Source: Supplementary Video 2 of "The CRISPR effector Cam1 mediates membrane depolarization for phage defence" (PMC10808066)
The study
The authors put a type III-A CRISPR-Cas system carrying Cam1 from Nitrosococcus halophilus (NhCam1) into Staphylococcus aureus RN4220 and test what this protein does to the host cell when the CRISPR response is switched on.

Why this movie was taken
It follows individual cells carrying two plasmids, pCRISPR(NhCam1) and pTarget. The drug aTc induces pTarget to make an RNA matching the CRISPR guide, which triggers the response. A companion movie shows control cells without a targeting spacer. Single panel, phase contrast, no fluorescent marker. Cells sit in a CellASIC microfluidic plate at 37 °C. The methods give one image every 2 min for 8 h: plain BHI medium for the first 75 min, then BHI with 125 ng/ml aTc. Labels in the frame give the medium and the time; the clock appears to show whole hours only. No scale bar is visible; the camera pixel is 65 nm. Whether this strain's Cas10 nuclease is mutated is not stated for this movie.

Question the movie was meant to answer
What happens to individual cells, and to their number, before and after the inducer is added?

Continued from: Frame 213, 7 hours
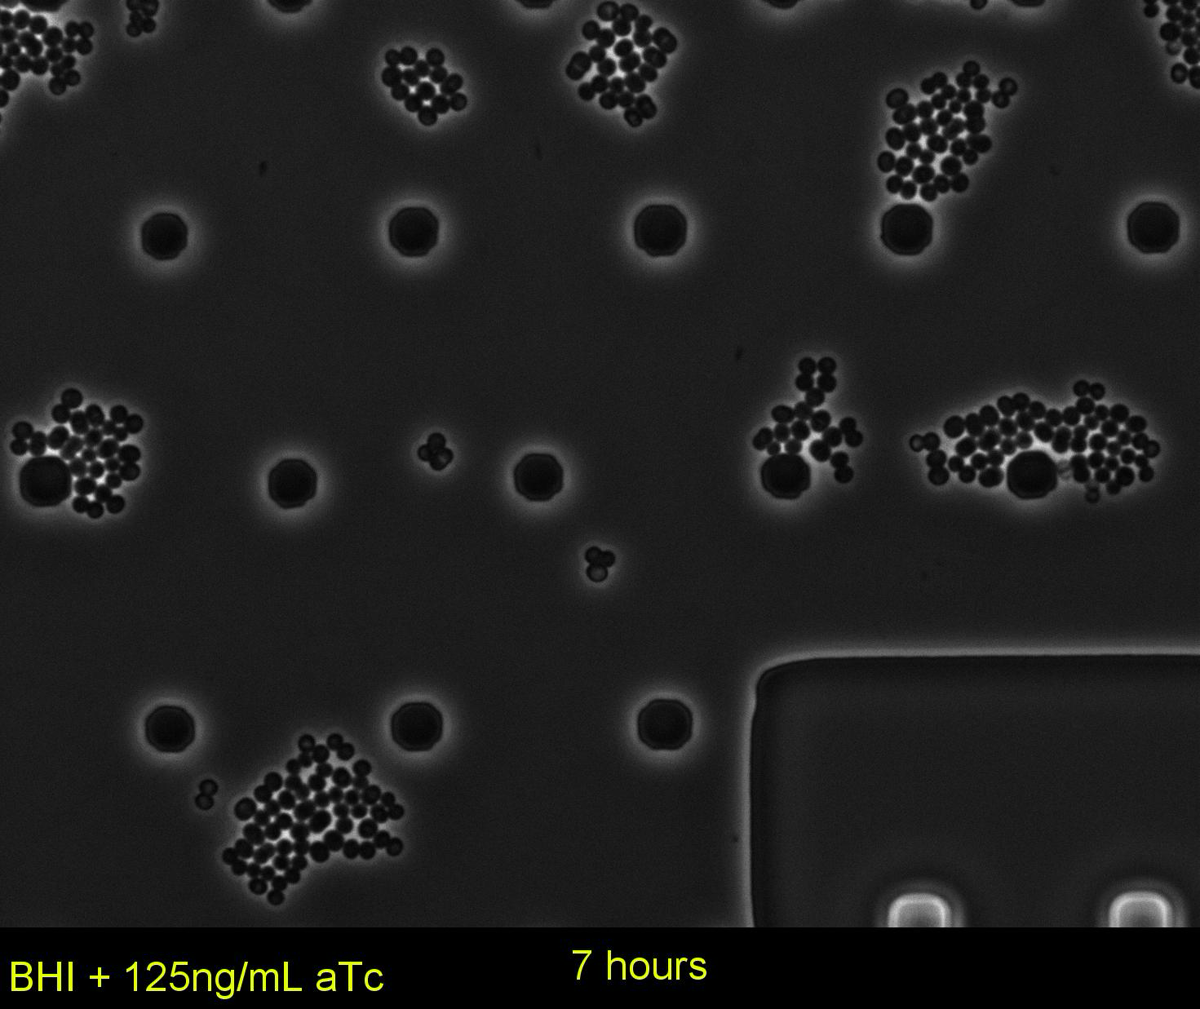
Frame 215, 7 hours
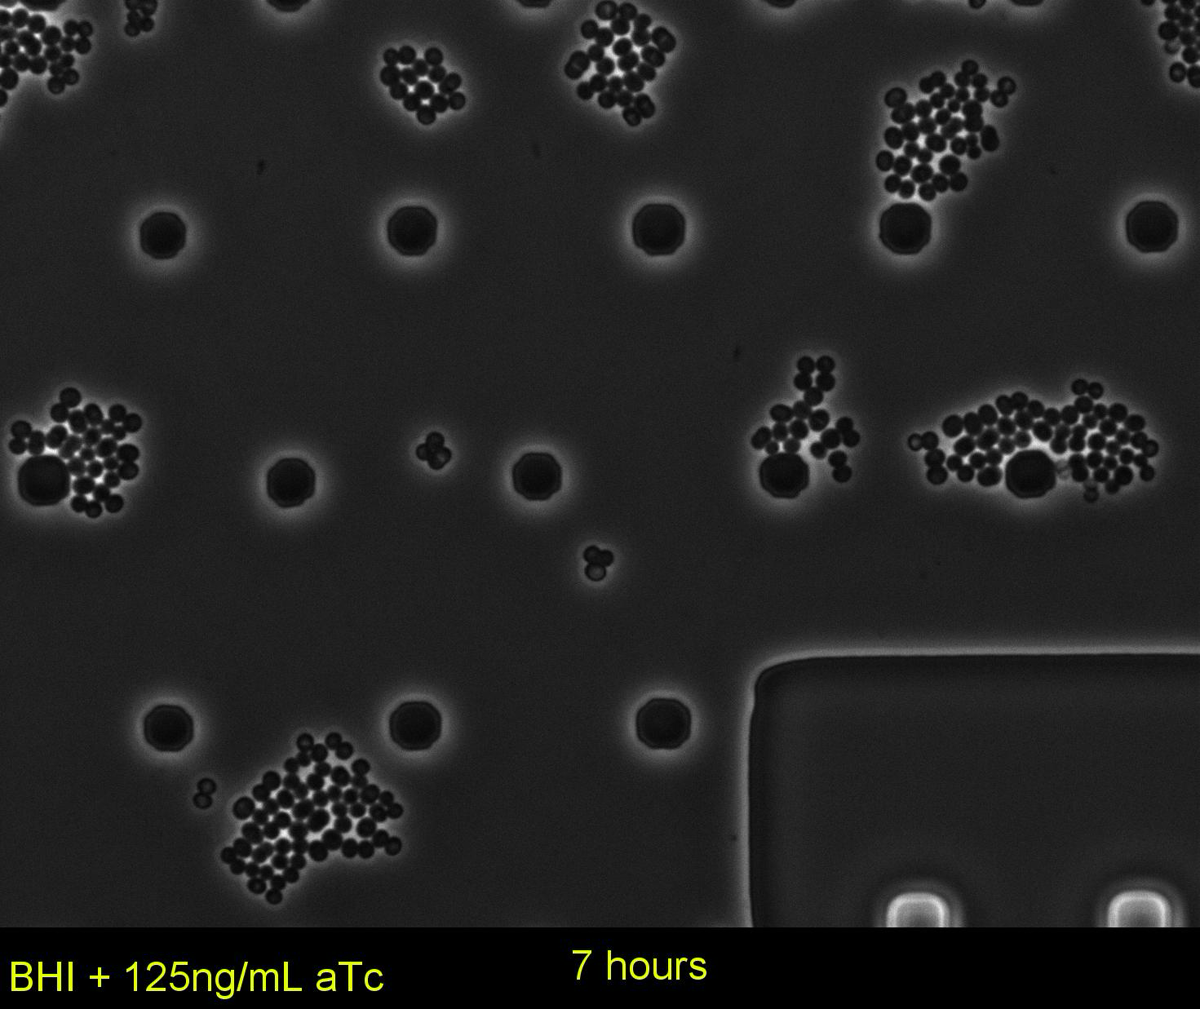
The population hardly changes over these roughly four minutes, nearly six hours after inducer, so the interval cannot separate arrested cells from slowly cycling ones. Both smallest groups keep their number, and the free pair beside the lower group stays two cells.

The one local event is on the outer flank of the free cluster nearest a pillar, where a large, dark, oblong body pivots abruptly by about a right angle and the small cocci beside it rearrange, one of them apparently splitting. The oblong body itself was already there and does not divide. It is probably a cell that has enlarged without separating, or two sisters still joined, and a neighbour's daughters popping apart probably pushed it round. Envelope remodelling therefore continues beside a cell whose division is held up.

No new ghost appears. The pale coccus of the former pair keeps its dark rim, and the shell of the septate cell stays against its pillar, so the loss of cytoplasm has not visibly spread to neighbours.

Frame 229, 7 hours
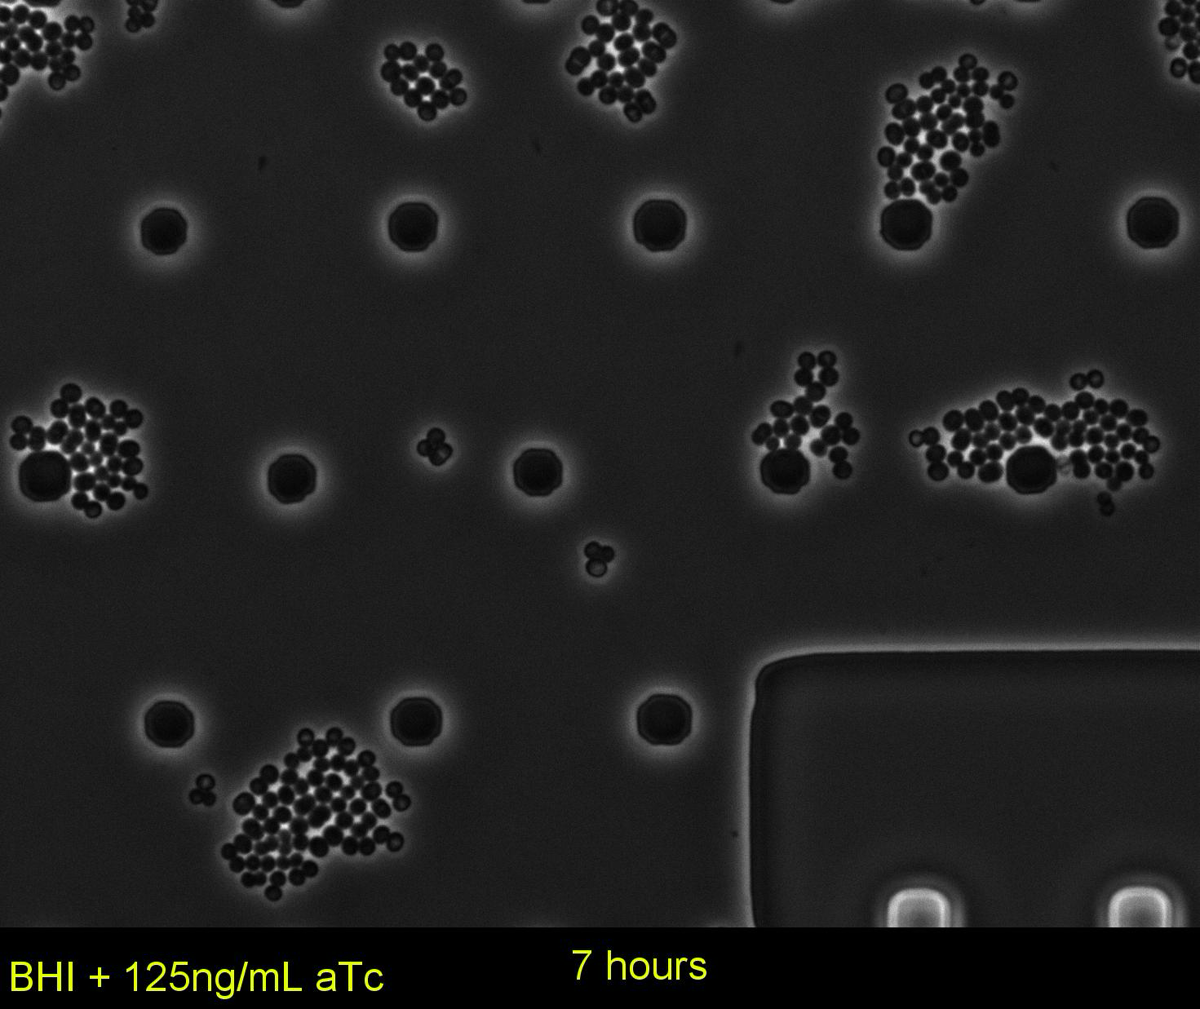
A minority of cells is still completing division more than six hours after inducer, so the response has not stopped every lineage. The free pair beside the group below the pillars becomes a trio late in this roughly half-hour interval, as one sister splits. The group next to it gains a few cocci, including a new pair on its flank, and the edge-pillar group, nearly constant for the last hour, adds a few. In the free cluster nearest a pillar, small cocci divide, but the large, dark oblong body on the flank stays undivided, so growth without separation persists there.

Beneath the crowded colony, two small bodies swing outward abruptly early on and then stay put. They can be followed back to the two remnants pushed to that margin earlier, and they lack the bright halo of living cells. They are probably the shells of the two lysed cocci, shrunken after losing turgor and tethered by wall material; away from the colony's bright surround, an empty wall looks dark.

Both smallest groups and one free cluster add no cells, and the pale coccus keeps its dark rim. Long arrest with only occasional lysis remains the best reading for these cells, with Cam1-induced membrane dysfunction a plausible but unseen cause.

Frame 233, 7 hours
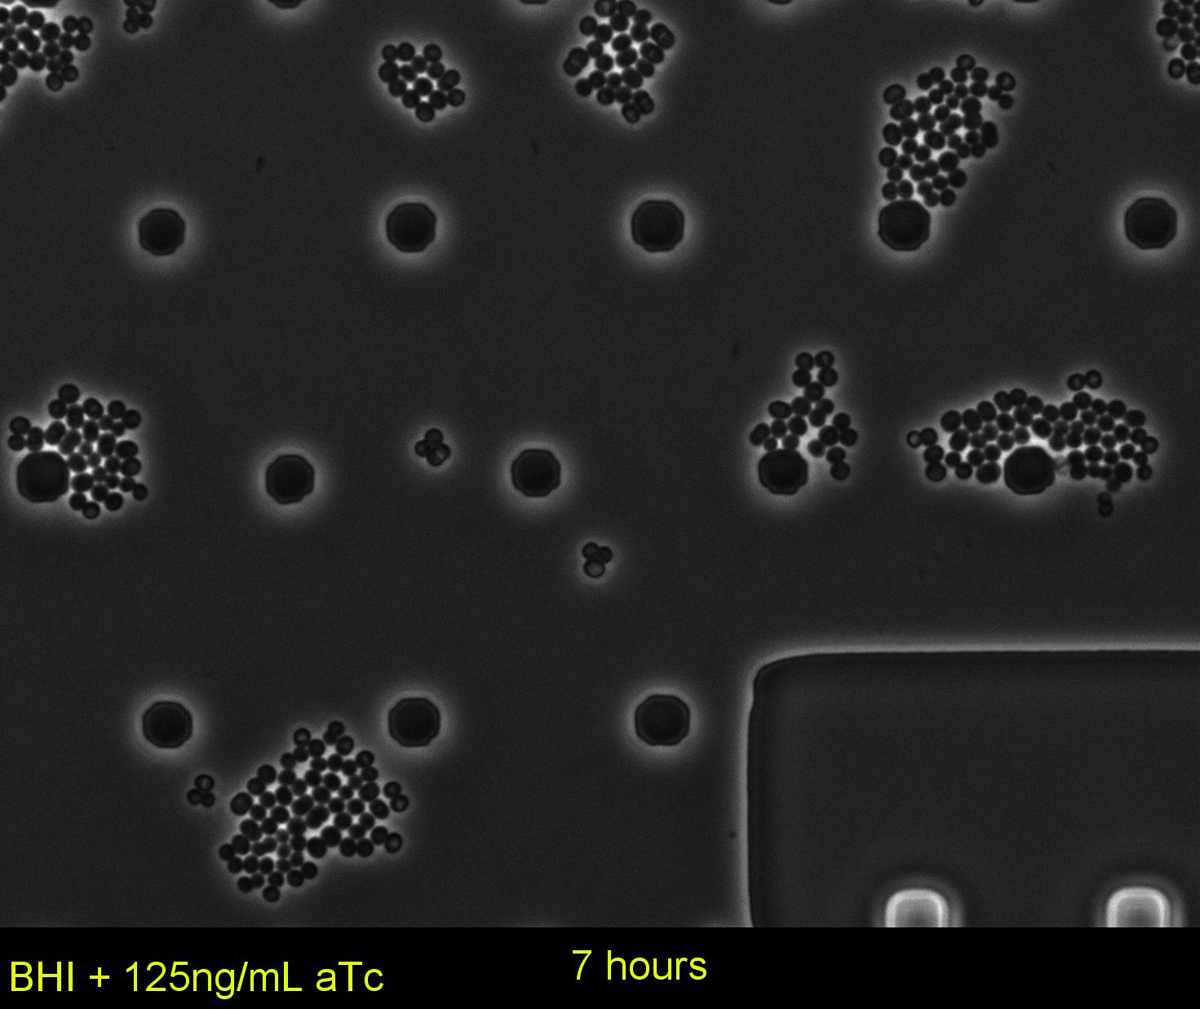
A few lineages are still dividing about six and a half hours after the inducer switch, while most of the population does not change over these roughly eight minutes. Late in the interval, one of two cocci at the upper edge of the group below the pillars splits and its sister swings outward. A coccus low in the crowded colony, beside the earlier lysis site, also becomes two small cells, so neighbours of lysed cells can still divide. The free cluster nearest a pillar gains about one.

Both smallest groups, the neighbouring trio and most of the central-pillar group add no clear cells. Eight minutes says little alone, but for the two smallest groups it extends a pause of several hours, far longer than a normal S. aureus cycle. Their envelopes have not visibly burst, and the pale coccus keeps its dark rim, so arrest without lysis still fits there. Cam1 remains a plausible cause, though some of these cells already grew slowly before induction.

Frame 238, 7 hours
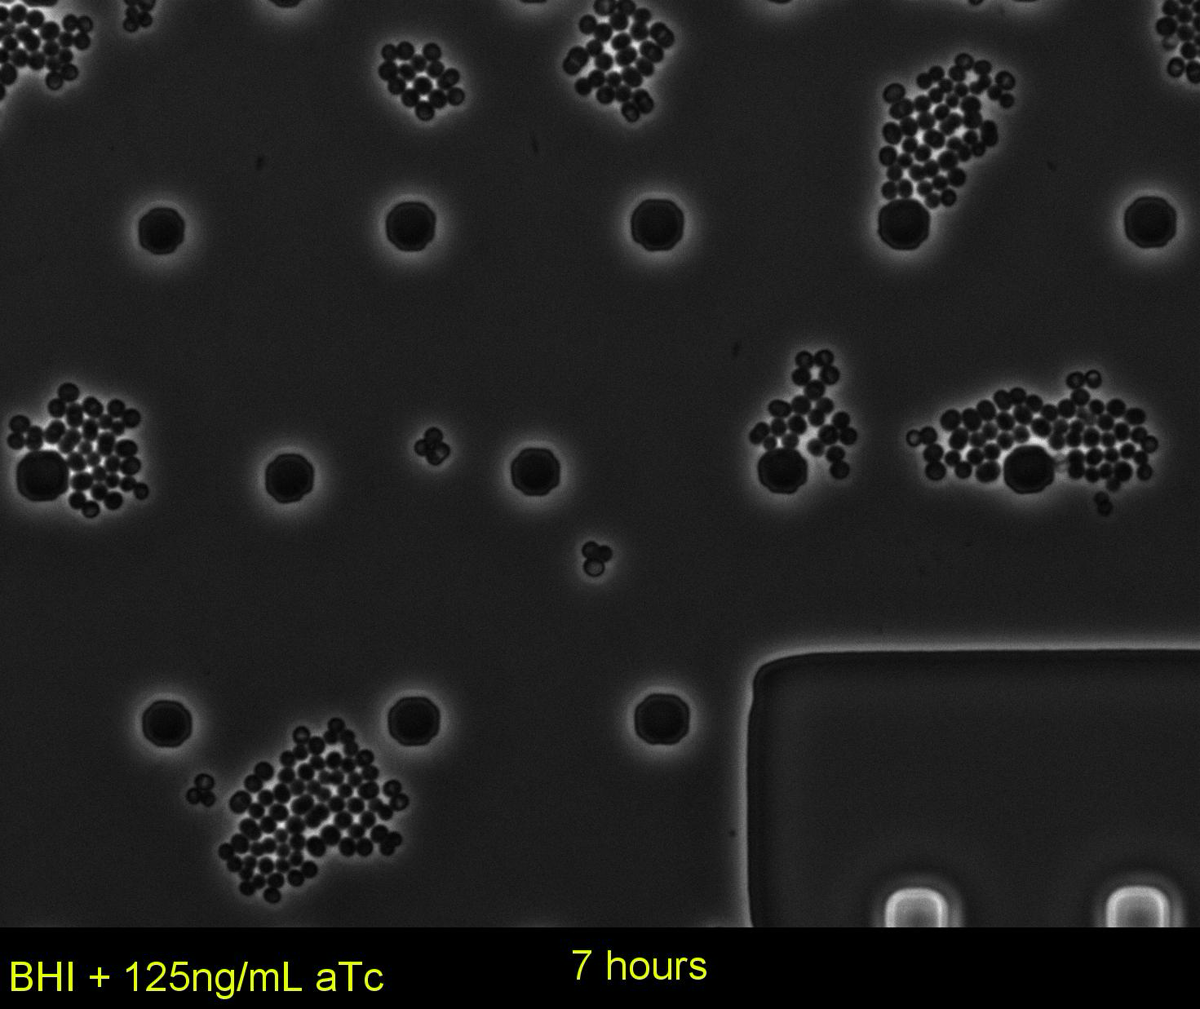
The lineage below the pillars is dividing actively about 6 h 40 min after inducer, while most other cells hold their number over these roughly ten minutes. On that group's outer flank two cocci split, one of them pale-centred just before it became two closely packed dark bodies. Cocci in its interior, at its upper edge and near its far end split as well. The group gains about half a dozen cells in all, roughly a tenth of its size, so its members are cycling fast enough to escape whatever holds the others. The pale centre again preceded division rather than death.

The neighbouring trio and the two smallest groups add none, and the pale coccus in one of those keeps its dark rim. The two small bodies beneath the crowded colony, probably lysed shells, tilt closer together without growing, as expected for empty walls moved by flow on remaining wall material. With no new ghost, prolonged arrest beside a dividing minority remains the best reading.

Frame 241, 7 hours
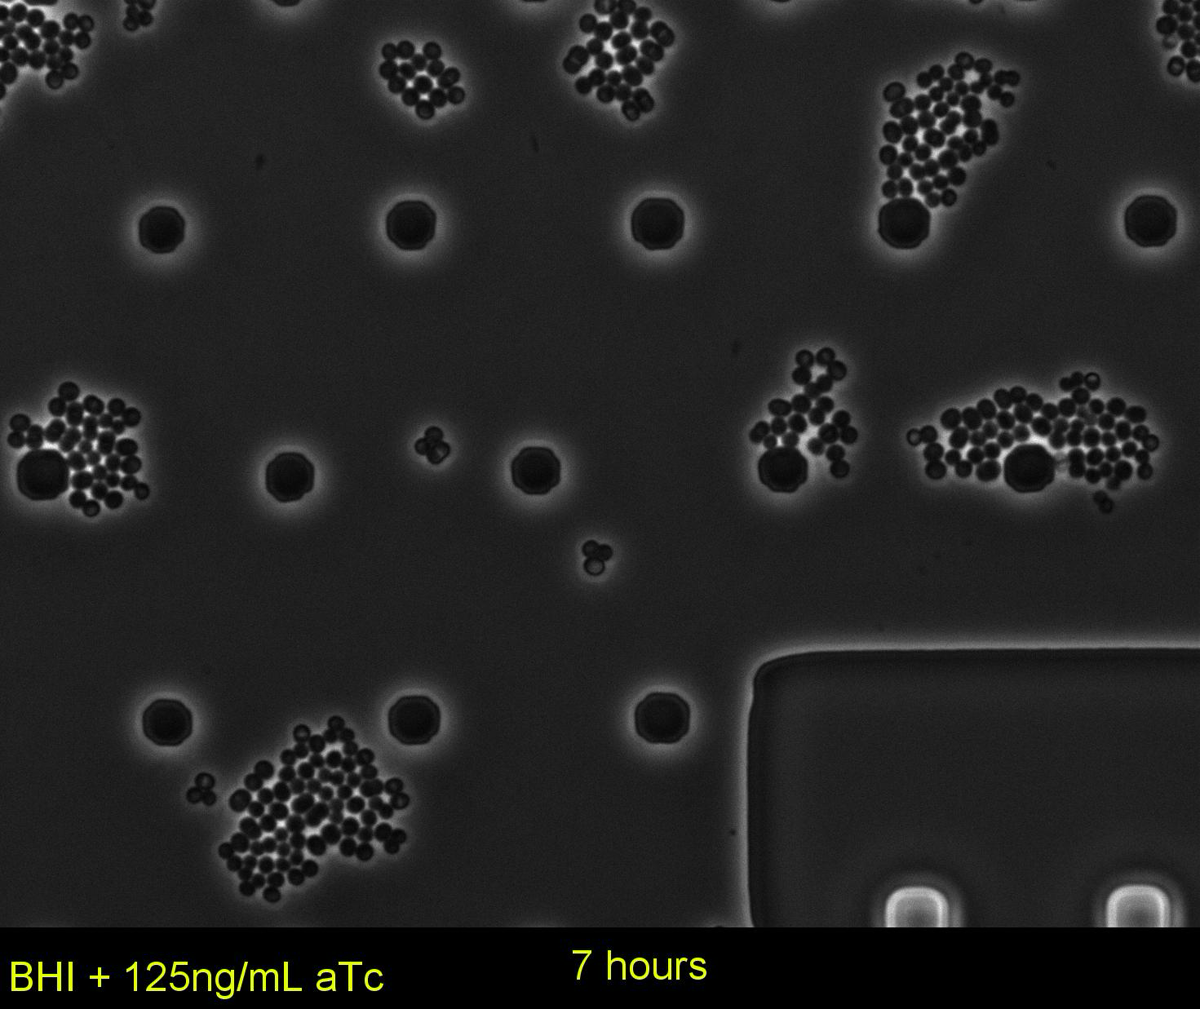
A few cells are still completing division as the recording ends, about 6 h 45 min after inducer, so the response has not shut down every lineage. Midway through these roughly six minutes, a coccus on the crowded colony's upper edge abruptly becomes two smaller ones beside a pale-centred neighbour. On the outer flank of the free cluster nearest a pillar, a large pale-centred coccus also splits. In the central-pillar group, the coccus linking the square at the tip to the rest divides, and the square spreads apart.

The two smallest groups add nothing, and the pale coccus keeps its dark rim. Overall, about three dozen cells have become about three hundred, only about three doublings in eight hours, with four cells clearly lysed. The companion cells without a targeting spacer managed about five doublings in six hours and then filled the field, so the slowing goes with target recognition. The growth here is uneven, with prolonged arrest in some groups and escape or weak activation probable in others. That fits Cam1 impairing membrane function while seldom bursting cells, but phase contrast cannot show membrane potential.

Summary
These S. aureus cells use a type III-A complex that, on binding target RNA, is known to make cyclic oligoadenylates, which activate the membrane effector Cam1. In plain BHI (0 to 75 min), about three dozen cocci divided asynchronously and roughly doubled. Division carried on for about 40 minutes after aTc, reaching about a hundred cells late in clock hour 1, at the same pace as cells without a targeting spacer. This fits a delay while target RNA and messenger accumulate. Net growth then slowed step by step: the doubling time went from about 75 minutes before inducer to about five hours in clock hour 4, and the cells needed six more hours to triple, ending near 300. The families diverged: the group below the pillars grew from two cocci to about seventy-five by the end, while the two smallest groups and one or two free clusters held nearly constant for hours. Four cells clearly lysed: two adjacent cocci, probably sisters, within two minutes of each other about 3 h 30 min after inducer, a swollen septate cell at about 5 h, and one at about 5 h 35 min. Almost all others kept a dark envelope. Cam1 is reported to depolarize the membrane (PMC12642688), which phase contrast cannot show.

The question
Largely answered. Before inducer, cells divide and their number rises (0-hour frame to the switch). After inducer, the population first keeps growing (late 1-hour frame), then slows several-fold without a fall in number or widespread lysis (5-hour and final frames). Some groups appear arrested while others divide to the end. In the companion movie, cells without a targeting spacer under the same medium schedule grew no faster before aTc, then doubled about every hour, reaching about a thousand by clock hour 5 and filling most of the field by the end. aTc itself or ordinary chamber growth therefore does not explain the slowing; it goes with target recognition. That comparison does not separate Cam1 from Cas10's own nuclease, whose state here is not given. A few founders were slow before aTc, and a few control cells also never multiplied. The movie shows neither membrane state nor whether arrested cells can recover.

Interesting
First, growth differs by family: two nearby founding pairs gave about seventy-five cells and three. Plasmid loss, escape mutations or uneven messenger levels could explain this. The difference is clear, the cause is not. Fluorescently marked plasmids, a target-transcript reporter, and sequencing of recovered growers would separate these.

Second, some cocci enlarge without separating. The trio covers about half as much area again from 1 to 6 hours with no division, and oblong, septate bodies persist in the slower clusters. Cell enlargement may outlast septation or daughter separation, as membrane depolarization could cause by mislocalizing division proteins. One such septate cell later lysed with its cross-band intact. Fluorescent D-amino acids, membrane dye and FtsZ-GFP would test whether septa are built but not split.

Third, one coccus in each of the two smallest groups lightens slowly through the whole movie but keeps a dark rim. It may be losing cytoplasmic density without bursting. However, the change began before Cam1 could be active, and pale-centred large cocci elsewhere went on to divide, so size or height may explain it. Propidium iodide, a voltage dye and z-stacks, compared with Cam1 CARF mutants, would show whether such cells are permeabilized or depolarized.

